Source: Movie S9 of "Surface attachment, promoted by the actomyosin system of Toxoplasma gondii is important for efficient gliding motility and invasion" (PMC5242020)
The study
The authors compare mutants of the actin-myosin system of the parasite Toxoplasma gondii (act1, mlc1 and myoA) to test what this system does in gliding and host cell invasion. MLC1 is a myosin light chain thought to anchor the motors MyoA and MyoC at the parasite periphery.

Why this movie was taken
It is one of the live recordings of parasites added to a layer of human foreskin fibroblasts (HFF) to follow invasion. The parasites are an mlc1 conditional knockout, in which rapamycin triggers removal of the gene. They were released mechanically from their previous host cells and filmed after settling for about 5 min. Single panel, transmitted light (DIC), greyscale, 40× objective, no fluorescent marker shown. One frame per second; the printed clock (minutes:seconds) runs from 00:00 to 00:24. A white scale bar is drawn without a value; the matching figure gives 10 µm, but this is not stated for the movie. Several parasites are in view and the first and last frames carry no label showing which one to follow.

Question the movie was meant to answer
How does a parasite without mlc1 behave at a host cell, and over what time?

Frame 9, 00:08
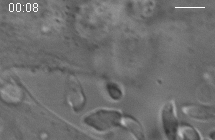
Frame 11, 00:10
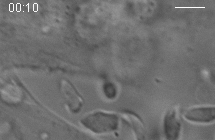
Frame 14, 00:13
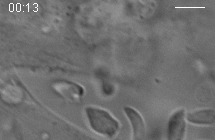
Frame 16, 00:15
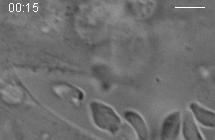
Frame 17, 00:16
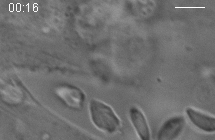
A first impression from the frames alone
Entry has a slow phase and then a sudden final draw-in, with the waist staying at the host edge. Frames: from 00:08 to 00:15 front and rear each advance only a few tenths of a micrometre to about 1 µm per second (if the bar is 10 µm), while the waist stays at the host edge. Once only a small bead, about 2.5 µm wide, remains outside, the rear jumps about 2.5 µm in a second and continues fast for another second. The whole entry takes about 8-9 s with no long stall. Established: earlier work reports slower or stalled entry for this mutant, and wild-type parasites also speed up late. Inference: the jump begins when the widest part is already past the waist, so elastic release of a squeezed body, or host cortex or membrane closing behind the rear, could supply the last step without peripheral MyoA/MyoC. Leftover MLC1, or a parasite that kept the gene, explains it equally well.

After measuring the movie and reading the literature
Mutant parasite speeds up late while entering cell
One Toxoplasma parasite lacking a motor-anchoring protein slid slowly into a human cell and then moved about four times faster for two to three seconds at the end, a late acceleration already described for normal parasites and not shared by every mutant filmed in this paper.

What cannot be tested comes first: this is one unlabelled event at one frame per second, with no wild-type movie and no marker for nucleus, junction or actin. The motion can be measured; its cause cannot.

The motion is real. In two independent measurements the rear of the entering mlc1 mutant moved at roughly 0.2-0.7 µm/s until 00:14, then at 1.1-1.4, 2.0 and 1.3-1.8 µm/s over the next three seconds before slowing (assuming the 10 µm bar of Fig. 7d). The waist stayed within about 1.4 µm near the host edge through 00:14 and could not be followed after that. Drift was negligible and no frame was duplicated. One group of neighbours moved slightly more at 00:14-00:16 and the other did not, so a timing fault is unlikely but not impossible.

Two points of the first description change. Entry took about 11-12 s, not 8-9. And the front moved with the rear (1.7 and 1.3 µm/s in the two fastest intervals) at a length of about 8-9 µm, so the whole parasite surged, starting about 55-65% inside. This speaks against axial recoil; a squeeze on the tapering rear remains possible.

A surge of this speed is absent from all three other invasion movies. The fast act1 mutant never exceeds 0.48 µm/s and slows at the end; the slow act1 mutant creeps and stalls, though its late tracking failed. The slow mlc1 mutant does speed up about fourfold at the end, from 0.06 to 0.24 µm/s, which my earlier inspection by eye had missed and which is less certain because the outline fades.

The source paper shows this event in Fig. 7d as its fast mlc1 invader, ending with a YFP-positive parasite at the same position, the sign of gene excision. It reports total entry time only. Leftover protein is not excluded, because I found no induction time for these movies, and MyoC remains at the basal end without MLC1.

Late acceleration is known. PMC6893294 describes wild-type entry as fast, paused at about one third, then accelerating to completion, with mlc1 and other mutants stalling about when the nucleus reaches the junction. A stationary junction is also established (PMC4316648). My inference is ordinary passage of the bulky mid-body followed by easier completion. Against it, the slow phase here was not a pause, the speed-up came later than one third, and the act1 entries lack it. What is left as new is one measured rapid mlc1 entry.

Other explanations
1. Elastic release of a squeezed body, or host membrane/cortex closing behind the rear (first reader): about 20%. For: starts after the middle has passed the waist; brief; relative late speed-up in S10 too. Against: front and rear advance together (1.74 and 2.04 µm/s) at nearly constant length, so axial recoil is not seen; no surge in S7 or S8. A squeeze on the tapering rear would also move the whole body and is not excluded.
2. Remaining parasite motor: about 15%. Kept gene is disfavoured: the last Fig. 7d panel shows a YFP-positive (excised) parasite at the invader's final position, though identity between the two times is by position only. Leftover protein is not excluded: MLC1 reaches background by 48 h and MyoA leaves the pellicle by 72 h, but I found no induction time for the invasion movies. MyoC stays at the basal end without MLC1, the end that is last outside.
3. Host protrusion push, as reported for MyoA-deficient parasites (PMC5101828): about 5%. None visible; DIC at 1 frame/s would miss a thin one.
4. Focus, tilt or timing artefact: about 5%. Tilt and blur could exaggerate projected speed; the mild rise in the lower neighbours at 14-16 s is weak evidence for irregular timing, contradicted by the left neighbour.

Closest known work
PMC6893294 (passages opened), nearest. Same: HFF, DIC, speed profiles, wild type and act1/mlc1 cKO and myoA KO; pause then acceleration to completion, linked to nuclear passage. Differs: apical tip tracked; mutants described as stalling up to 8 min. Left as new: one rapid mlc1 cKO entry with rear and front both measured and a late whole-body surge. Its Appendix Fig S2 was not available to me and may already plot such a profile.
PMC4316648 (passages opened): more than 1,000 events; static junction, brief slowing, then progression. Not this mutant.
PMC3954763 (passages opened): stop-and-go myoA KO entry, fastest about 25 s.
PMC5101828 (passages opened): host protrusions drive MyoA-deficient entry.
PMC4184798 (passages opened): theory of membrane wrapping and junction line tension in malaria invasion.

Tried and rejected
Fixed-threshold extents along a curved axis were contaminated by a neighbour and background; replaced by component tracking and confirmed by gradient tracking. My first reading of S10 by eye as having no late speed-up was changed by tracking. Drift and duplicate frames: not found. Irregular timing: not supported, not fully excluded. Axial recoil: not seen. Kept gene: disfavoured by the YFP panel. S8 late tracking failed.

